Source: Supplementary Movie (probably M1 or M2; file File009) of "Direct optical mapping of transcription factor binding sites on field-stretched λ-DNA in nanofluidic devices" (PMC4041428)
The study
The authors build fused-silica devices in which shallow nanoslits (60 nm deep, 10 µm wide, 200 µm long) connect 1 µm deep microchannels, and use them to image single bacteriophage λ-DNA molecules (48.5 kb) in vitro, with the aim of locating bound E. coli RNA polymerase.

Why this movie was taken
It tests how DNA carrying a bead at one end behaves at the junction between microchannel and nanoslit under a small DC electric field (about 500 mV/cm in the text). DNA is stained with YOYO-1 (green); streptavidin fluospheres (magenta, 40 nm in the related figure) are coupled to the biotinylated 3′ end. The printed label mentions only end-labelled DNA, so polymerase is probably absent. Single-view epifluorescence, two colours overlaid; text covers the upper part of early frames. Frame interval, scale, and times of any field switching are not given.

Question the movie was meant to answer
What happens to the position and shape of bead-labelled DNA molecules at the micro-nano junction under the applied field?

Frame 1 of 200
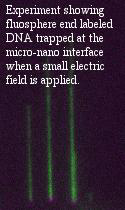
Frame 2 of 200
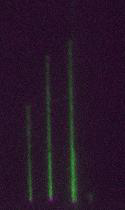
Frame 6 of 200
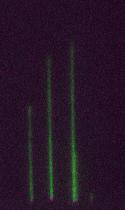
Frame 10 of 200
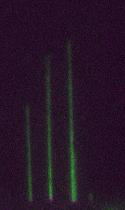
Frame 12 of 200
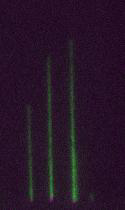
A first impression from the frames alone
Steady YOYO-1 gradient is opposite to the expected tension-thinning profile. Seen: strands are brightest near the anchor and fade toward the free end for the whole movie, in strands of different length and age. Established: in a field-stretched tethered chain, tension is greatest at the anchor, so DNA per unit length should be lowest there and rise toward the slack free end. Inference: hidden companion molecules cannot easily give every strand the same trend. Tip fluctuation blur affects only the end. Dye density following tension, a depth or focus gradient away from the mouth, or uneven illumination remain. The earlier notes found that profiles match better when measured from the free ends, which favours a property of the chain over a fixed optical gradient.

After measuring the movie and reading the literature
Tethered DNA grows brighter toward its anchor
In this one movie, DNA held by one end in an electric field is two to three times brighter near the held end in long strands, and the two molecules followed from capture arrived almost evenly bright and developed this gradient afterwards; why is not settled.

The cause could not be tested: field strength, brightness calibration, frame interval and a usable field step are all missing, and the effect is absent in both other movies that could show it. In other6, 6 of 6 strands are flat, and the one settled strand of other5 is near flat. This shows the measurement can return a flat profile, and limits the finding to this movie and, by eye, Fig. 2a of the paper.

Within this movie the first reader's observation holds. Five of five settled long strands are brighter near the anchor, two to three times so in the longest. DNA packing alone would predict the opposite.

The word "steady" is wrong. Two of two strands followed from capture, D and F, begin almost evenly bright and steepen about threefold in slope. F doubles near its base and hardly changes near its tip, while its neighbour B changes little at the same heights. Total fluorescence of F rises by half. This rejects a static lamp or focus gradient, and a mere shift of existing DNA or dye. A third arrival, X, is nearly flat in its upper part but brightens there as well, and is lost after seven frames.

What orders the brightness is less certain. Without scaling, distance from the free tip beats distance from the slit mouth in 22 of 24 simultaneous pairs, drawn from six strands. Two pairs go the other way. Later, D becomes 20-35% dimmer than B and F at the same tip distance, so one common curve does not hold through the movie. With a free amplitude per strand, the two co-ordinates fit equally well.

Tension grows with distance from the tip, and YOYO-1 is known to bind more under tension (PMC4557362). That is my leading explanation, at about 40%, but the force needed is several times my rough estimate. Dye uptake with electrophoretic drift toward the anchor, or a slow chemical gradient near the mouth, remain open.

The paper says staining is uniform and stretching more even at high field; in the text and figures I examined it does not discuss the gradient. Its Fig. S6a shows a strand without an obvious fade. I found the underlying chemistry in print but not this profile, and class it as a new case of a known kind. A calibrated field step, together with a change of salt, would separate tension from drift.

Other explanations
1. Dye uptake plus electrophoretic drift of the cationic dye toward the cathode/anchor; 28%. For: tip-referenced, accepts a near-linear profile, needs no high force; Fig. 2a marks the mouth as minus. Against: drift alone conserves dye, yet total rises; dye motion not seen.
2. A gradient set by distance from the mouth; 18%. For: equal fit with free amplitudes, and 2 of 24 pairs prefer it unscaled. Against: a static lamp, focus or background gradient is rejected by flat new D and F in the field where old strands are graded; a slowly acting chemical gradient (salt or dye near the mouth) is not rejected.
3. Several molecules of different length on one bead; 5%. Real for C, which drops to a short strand at frame 30; A2 shows a similar step. Against: smooth ramps in D and F.
4. DNA packing, tip blur, bleaching, codec or display; 9%. Total signal is not conserved and width barely changes. Bleaching may add to the late dimming of D, but cannot make F brighten. Nonlinear display could alter sizes of all ratios.

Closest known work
Nearest: PMC4557362 (opened, passages): optical tweezers show YOYO-1 coverage rising exponentially with tension, about 6 pN, mainly by off-rate. Same dye; differs because tension is set by two held ends rather than graded along a field-held strand. What is left as new is only the observed gradient and its growth after capture in a nanoslit; its cause is not established. PMC3799460 (opened, passages): YOYO-1 stains molecules unequally and equilibrates slowly; fits the unequal flat strands of other6 and argues against quick exchange. PMC12377632 and PMC5736724: abstracts only, not opened; neither abstract mentions this profile. Ten searches found no report in titles or openings; non-open work may exist.

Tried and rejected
Static illumination, focus or background gradient: rejected by flat new strands beside graded old ones. Compression lag: abrupt loss of X. Bead bleed-through: base rows excluded. One curve for all ages: not kept, since D is 20-35% dimmer late. Bleaching ruled out by F matching B: withdrawn as a general claim for the same reason. Relative-length scaling: poorer unscaled, but best for late D and B with free amplitudes (3.7%). Field-off reversal in other6: attempted with fixed lines, but strands shift after re-application, so no result. X near its base not used because A overlaps it. Slope of E against time: too noisy.

